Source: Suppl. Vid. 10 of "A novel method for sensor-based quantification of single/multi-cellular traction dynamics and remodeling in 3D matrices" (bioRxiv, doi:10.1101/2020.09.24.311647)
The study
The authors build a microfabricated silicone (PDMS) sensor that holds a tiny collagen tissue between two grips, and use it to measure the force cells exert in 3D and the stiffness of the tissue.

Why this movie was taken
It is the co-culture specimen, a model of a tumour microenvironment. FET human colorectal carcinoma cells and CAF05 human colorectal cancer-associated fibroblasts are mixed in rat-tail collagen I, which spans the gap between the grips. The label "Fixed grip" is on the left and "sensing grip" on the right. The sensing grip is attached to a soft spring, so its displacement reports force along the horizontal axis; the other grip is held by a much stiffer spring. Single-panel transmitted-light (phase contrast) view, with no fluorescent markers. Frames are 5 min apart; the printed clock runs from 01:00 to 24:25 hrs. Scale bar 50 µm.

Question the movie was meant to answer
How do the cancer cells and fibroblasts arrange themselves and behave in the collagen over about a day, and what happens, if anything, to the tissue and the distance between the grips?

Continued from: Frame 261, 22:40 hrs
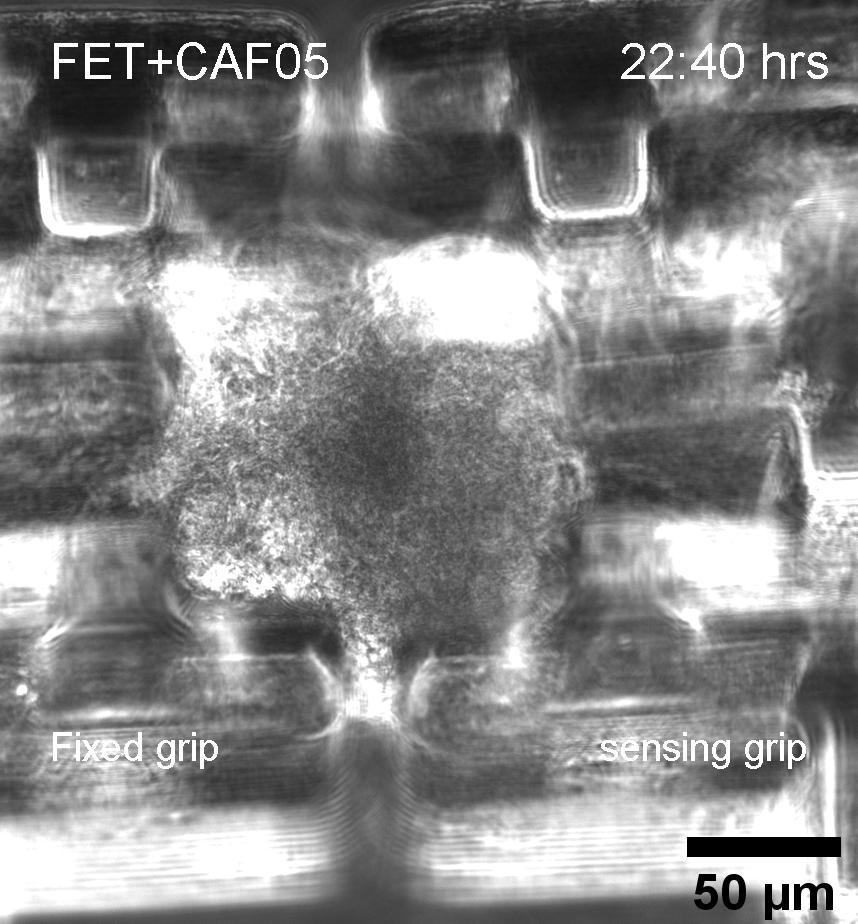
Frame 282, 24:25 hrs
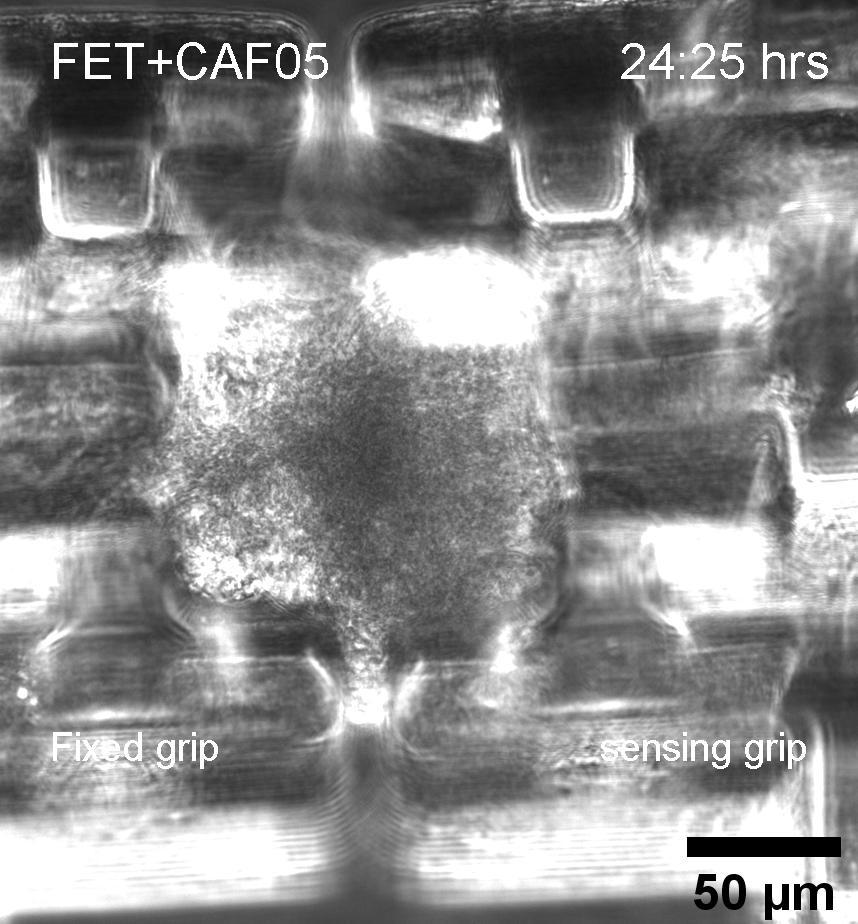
The tissue shortens steadily to the end: the gap narrows about 4 µm more in 105 minutes while the fixed grip stays put. About a third comes in the first 20 minutes, then the pace slows but does not stop. By about 22:50 the gap passes its narrowest earlier value, reached just before the 20:55 relaxation, so this is new contraction and not recovery. The cells can still add actomyosin tension late in the day, or the matrix keeps yielding to them. The gap is now about 15–18 µm, against roughly 45 at the start.

The merged body compacts with it: its dome sinks about 2–3 µm and its sensing-side border moves in. The rounded bulge there loses its ring-like outline within 15 minutes, by 22:55, and flattens into the border, probably a cell spreading or being absorbed.

A bright body grows beside the sensing post from 23:00. By 23:10 it is elongated, with a thin tail reaching down toward the dome; its outer edge then swings and advances about 20 µm over the grip in 20 minutes as the tail withdraws. By 23:30 it spans about 40 µm with a straight lower edge, and it stays. Spreading with tail retraction suggests a motile, adherent cell, perhaps the first plausible CAF, though a loose sheet recoiling onto the grip could look similar. It sits outside the main tissue, so its share of the pull is unknown.

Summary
Cells in the collagen pull on fibrils, probably with actomyosin through integrins. The connected matrix passes that pull to the softly sprung sensing grip. From 01:00 to 24:25 the gap narrows by roughly 30 µm, from about 45 to 15–18 µm, nearly all of it from the sensing grip.

Shortening is uneven. It is fastest at first, then slows steadily until 08:50. A surge begins abruptly at that moment, takes 7–8 µm by about 10:00, and is followed by more than three hours of near standstill. A step at 13:25 and short bouts around 15:40 and 17:30 add more. The tissue relaxes by 2–2.5 µm from 20:55 and lengthens again by 2.5–3 µm at 22:05. It recovers from the second loss by 22:35 and goes on shortening to a new minimum at 24:25. Both relaxations coincide with changes in the light, so an outside disturbance may have triggered them, but the lengthening and the recovery are real.

Meanwhile the loose mesh and scattered groups condense. A dense mass forms beside the sensing grip from 06:40 and is sharply bounded by 08:50. It takes in surface cells by 11:35 and sends a granular neck into the channel by 17:10. By 20:40 it forms an apparently continuous body with the fixed-side group, though full fusion is unproven.

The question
The movie answers partly. It clearly shows the tissue compacting and drawing the sensing grip inward; compare 01:00, 08:50, 15:40 and 24:25. Sustained displacement means sustained force, but force values need the spring stiffness. During the 08:50 surge the dense mass moves as a block and the looser fixed-side gel takes up the shortening.

It also shows cells gathering from separate groups into one compact mass, with rounded cells moving or being absorbed along its border (08:50–11:35). Whether the groups fuse or merely overlap stays uncertain, because outlines came and went with focus (13:20, 15:40, 22:10).

It does not show how the cancer cells and fibroblasts sort: nothing is labelled, and no spindle-shaped CAF was securely identified. Which cell type pulls, and how much, cannot be read here. A companion specimen with FET cells alone also narrows its gap, so carcinoma cells can pull; focus changes there prevent a fair comparison. In other tumour models CAFs actively compress cancer cells through actomyosin [PMC10618488].

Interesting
1. Contraction comes in episodes, notably the surge that starts within five minutes of 08:50 and fades by 10:00. This could mean cells engage the matrix together, or that a restraint or the collagen yields. I am confident of the timing, and that the mass moves rigidly while the fixed-side gel shortens, but not of the cause. A myosin reporter, with blebbistatin and cell-free controls, would separate these.

2. After 22:05 the tissue regains its lost length in about 30 minutes and then passes it. This may be active restoration of tension: in fibroblast microtissues force also returns after an external load is removed [PMC12187822]. The shortening is clear; what caused the drop is not. Repeating a controlled change of medium or temperature, with and without blebbistatin, would test it.

3. A sphere about 18 µm wide sits on the dense mass for roughly three hours, from about 07:45 to 10:50, then flattens into its outline by 11:35. It may be a rounded cell rejoining the aggregate, or a large bleb retracting. I moderately favour a cell. Membrane and nuclear labels would decide, and E-cadherin blocking would test whether adhesion drives its uptake.

4. A bright body appears at the sensing post at 23:00, elongates with a tail, and spans about 40 µm across the grip by 23:30. It could be a CAF leaving the tissue to spread on the grip. I have low confidence, as a recoiling sheet of collagen could look similar. Differently labelled FET and CAF05 cells imaged in z-stacks would test this.

